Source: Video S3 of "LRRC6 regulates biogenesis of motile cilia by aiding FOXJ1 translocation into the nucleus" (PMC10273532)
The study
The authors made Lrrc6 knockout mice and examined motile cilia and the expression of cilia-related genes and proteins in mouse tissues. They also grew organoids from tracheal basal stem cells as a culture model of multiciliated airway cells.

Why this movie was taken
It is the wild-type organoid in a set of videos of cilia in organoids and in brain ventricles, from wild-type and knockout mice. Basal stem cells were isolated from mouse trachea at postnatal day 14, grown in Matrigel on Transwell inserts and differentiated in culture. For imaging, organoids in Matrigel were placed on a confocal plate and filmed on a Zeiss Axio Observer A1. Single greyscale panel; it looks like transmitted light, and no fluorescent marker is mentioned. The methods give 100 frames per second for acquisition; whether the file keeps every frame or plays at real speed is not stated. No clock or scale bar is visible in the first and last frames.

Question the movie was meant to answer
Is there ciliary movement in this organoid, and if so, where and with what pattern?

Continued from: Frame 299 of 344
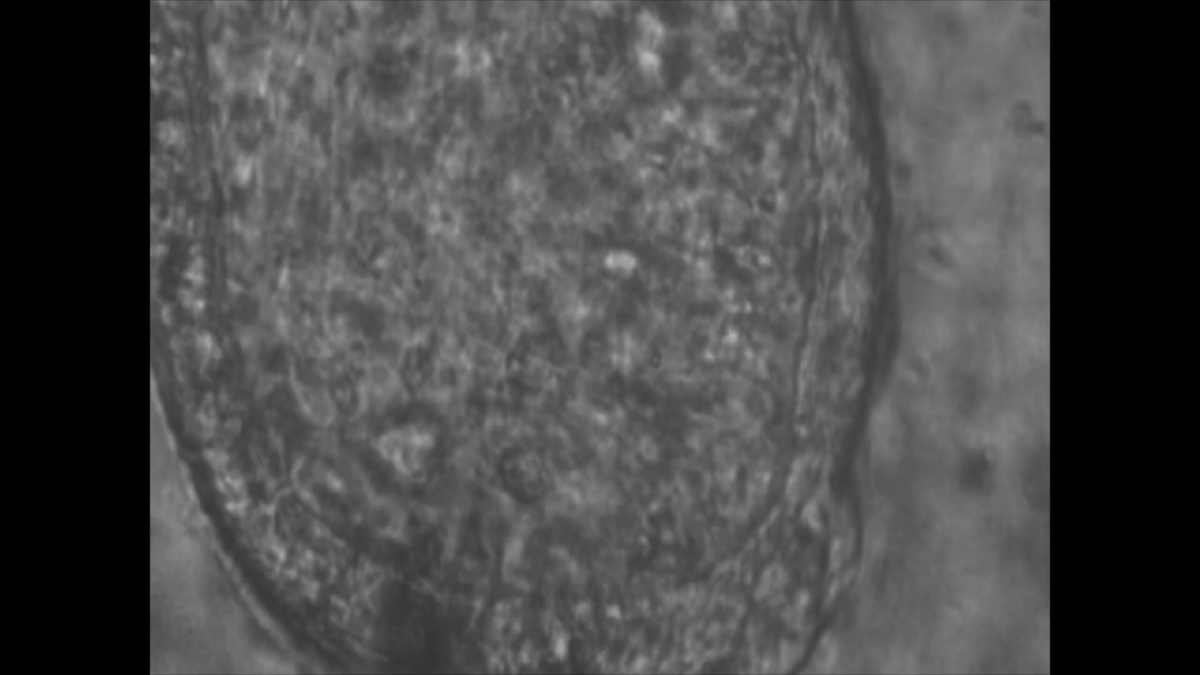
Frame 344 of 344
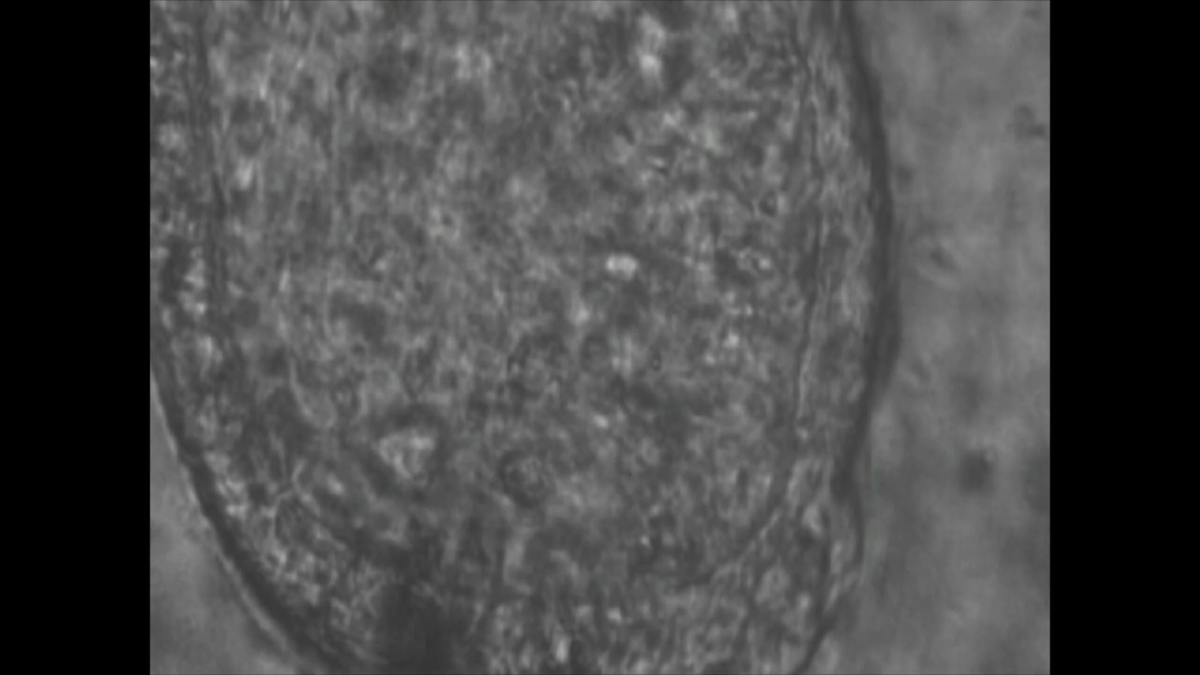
The organoid ends as it began, with patches of probable multiciliated cells still beating inside an intact, quiet wall. Their movement is as strong as in the first frames, and the several rates remain close to those seen before, so the ciliary activity is sustained throughout the recording with no sign of fading.

The dark body in the central region has shifted a little farther in much the same direction and looks rounder again. It is the only clear displacement relative to the epithelium; the inner contour, rounded bodies and compact bright body keep their arrangement, and there is no bulk flow through the lumen in this plane. A bright point below the bright body is more distinct, probably from a slight change in focus or in luminal material.

Single strokes are not resolved, so the waveform and the direction of the effective stroke cannot be judged. The frames nevertheless support normal motility in the simple sense that several groups of cilia move rhythmically in this wild-type organoid.

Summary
This airway epithelium, grown from tracheal basal stem cells, carries rhythmically moving patches inside its inner contour from the first frame to the last. They are best explained as groups of multiciliated cells whose dynein-driven cilia are seen face-on. The wall and inner contour keep their form, and most interior bodies keep their arrangement. The organoid drifts by about half the width of the bright interior body, together with the gel and a small mark in it, while the large dark spot over the gel stays put and is probably on the optics. There is no general loss of sharpness.

A dark body in the central active region becomes distinct early, then from about frame 150 moves slowly one way, by about one and a half widths of the bright body by the end. It is fainter at frame 299 but not gone. Every sixth frame repeats the one before, so the 344 frames hold 287 distinct ones and elapsed time is uncertain (about 2.9 s if these were taken at 100 per second).

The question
Yes. Ciliary movement is present, as at least 18 separate active patches covering about a fifth of the interior, many of them two to three bright-body widths across. They lie along the middle of the organoid and nearer both flanks, and one lies close inside the inner contour. Beat-range movement in the patches is about 16 times stronger in power than in the wall and over 30 times stronger than in the gel. Each patch keeps a rate of its own, mostly between 0.26 and 0.48 cycles per distinct frame. The pattern is therefore local and sustained, without a rhythm shared by the whole organoid. The stroke shape is not resolved.

At 100 distinct frames per second these rates would mean 26 to 48 beats per second, faster than the mouse airway averages of about 14 at room temperature and 19 at 37°C (PMC9178357). The file probably has a lower effective rate, or the rhythm is undersampled, so no true frequency follows from it.

The jerk about every six frames in the kymograph is not ciliary. It moves the gel as much as the organoid, is locked to the file's repeated frames, and also occurs in the knockout organoid movie. That movie shows no comparable rhythmic patches, which fits the need for LRRC6 in dynein arm assembly (PMC3602302). However, that organoid looks smaller, was filmed in its own focal plane, and its compression could hide weak movement.

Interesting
1. Neighbouring patches beat at different rates, and in one patch the phase of the beat shifts smoothly across it. This could be a local metachronal wave among cilia on one or a few cells, with no coupling between groups. I am confident of the separate rates and have low to moderate confidence in the wave, whose direction sampling near the limit cannot give. Raw frames at a higher rate with acetylated-tubulin or FOXJ1 reporter imaging would test it.

2. A dark body creeps across the central beating region. It could be mucus, debris or a shed cell pushed by cilia, but a sloping object passing through focus is possible. My confidence that it moves is moderate, and that cilia drive it low. Luminal beads imaged in depth, in wild-type and knockout organoids, would separate these.

3. The wall looks thicker and more irregular toward the rounded end, with a small outward bulge on one flank. This could mean local stratification, a basal-cell-rich zone or budding, but an oblique optical section is possible. My confidence is low to moderate; KRT5 and acetylated-tubulin staining with optical sections would test it.

